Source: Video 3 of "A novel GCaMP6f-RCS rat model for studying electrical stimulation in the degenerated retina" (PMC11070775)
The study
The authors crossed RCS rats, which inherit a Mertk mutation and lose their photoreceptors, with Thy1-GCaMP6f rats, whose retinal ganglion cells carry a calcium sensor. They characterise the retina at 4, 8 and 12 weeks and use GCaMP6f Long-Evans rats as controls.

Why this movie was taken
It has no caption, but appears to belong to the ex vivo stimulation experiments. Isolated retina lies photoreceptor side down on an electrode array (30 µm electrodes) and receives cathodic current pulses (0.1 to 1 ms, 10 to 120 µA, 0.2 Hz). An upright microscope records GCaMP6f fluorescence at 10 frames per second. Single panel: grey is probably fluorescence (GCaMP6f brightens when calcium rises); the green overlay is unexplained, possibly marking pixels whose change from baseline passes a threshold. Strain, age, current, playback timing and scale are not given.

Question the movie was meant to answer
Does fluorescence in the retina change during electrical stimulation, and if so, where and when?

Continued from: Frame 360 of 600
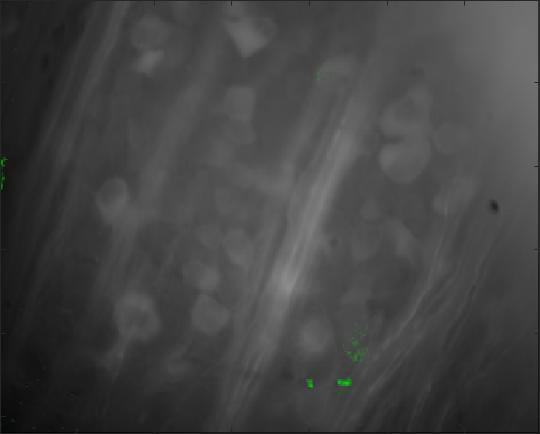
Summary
Retinal ganglion cells carry the retina's output as spikes. Spikes let calcium in through voltage-gated channels, and GCaMP6f brightens until that calcium is cleared. Here the cells rest, answer current pulses in a territory beside the central axon bundle, and recover. The grey image behaves like a fixed still, so activity can be read only from the overlay. Times assume 0.1 s per frame. Twelve "Stimulus" labels appear exactly every 50 frames, from frame 18 to frame 568, and a rise in the territory follows each within one frame.

The responses come in four sets of three. The first pulse of a set evokes the largest response (pulses 1, 4, 7 and 10), and the next two are smaller in every set; the thresholded signal falls to between about a sixth and a fiftieth of the set's first. One companion recording jumps at its fourth and seventh pulses and another at its fourth, so stimulus strength probably steps up every three pulses, with adaptation within sets. Most cells return to baseline before the next pulse early on. Bursts without a label occur after the first pulse and become prominent after the seventh, tenth, eleventh and twelfth. Activation could be direct, through bipolar cells, or through axons.

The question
Yes: fluorescence changes with stimulation, and the movie answers where and when clearly, but why only partly. Frame 1 has only scattered noise, and frame 114 is nearly at rest. Frames 23, 69 and 122 show local responses beside the central bundle. Frames 172–175, 219 and 319 show wider recruitment, with distant somata responding more weakly or not at all. Onset follows the label within one frame, the main signal usually peaks within a few frames, and most cells recover within 1–3 s. Twelve repeats make a causal link very likely. Without current values, electrode position, strain or synaptic blockers, the movie cannot give thresholds, separate direct from network activation, or show what degeneration changes.

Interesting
1. Responses shrink within each set despite 5 s rests (frames 23, 69, 122; then 172, 219, 269). Adaptation of the network or of the cells would fit, but ganglion cells in mouse retina did not obviously desensitise even at 2 Hz (PMC9407683). Bleaching cannot explain the recovery at each new set. I am confident of the decline, not of its cause. Logged currents, many equal pulses at several intervals, and synaptic blockers would test it.

2. Some somata fire about 0.3–0.6 s after a pulse, while neighbours decay (frames 122, 175, 274 and 324). One cell across the bundle does so after the fourth and seventh pulses, and the angular soma of the upper cluster after the third and sixth. The repeated delays favour slow synaptic drive or rebound from inhibition, but neither cell does so after every pulse. My confidence is moderate. Many repeats at fixed current, with glutamate and inhibitory receptor blockers, would test it.

3. Groups of cells burst without a label (frames 337–360, and often from about frame 478 on), and the active area shifts. The touching core pair outlasts its neighbours partly because it brightens again, after the fourth pulse and with the bursts after the seventh; slow clearance or nuclear sensor may add to this. A companion recording bursts before its first pulse, so network activity is more likely than unlabelled pulses. Rhythmic bursting in degenerated mouse retinas is abolished by blocking glutamate receptors or gap junctions (PMC4709854). My confidence is moderate. Recordings without stimulation, these blockers, and comparison of RCS with control retina would test it.

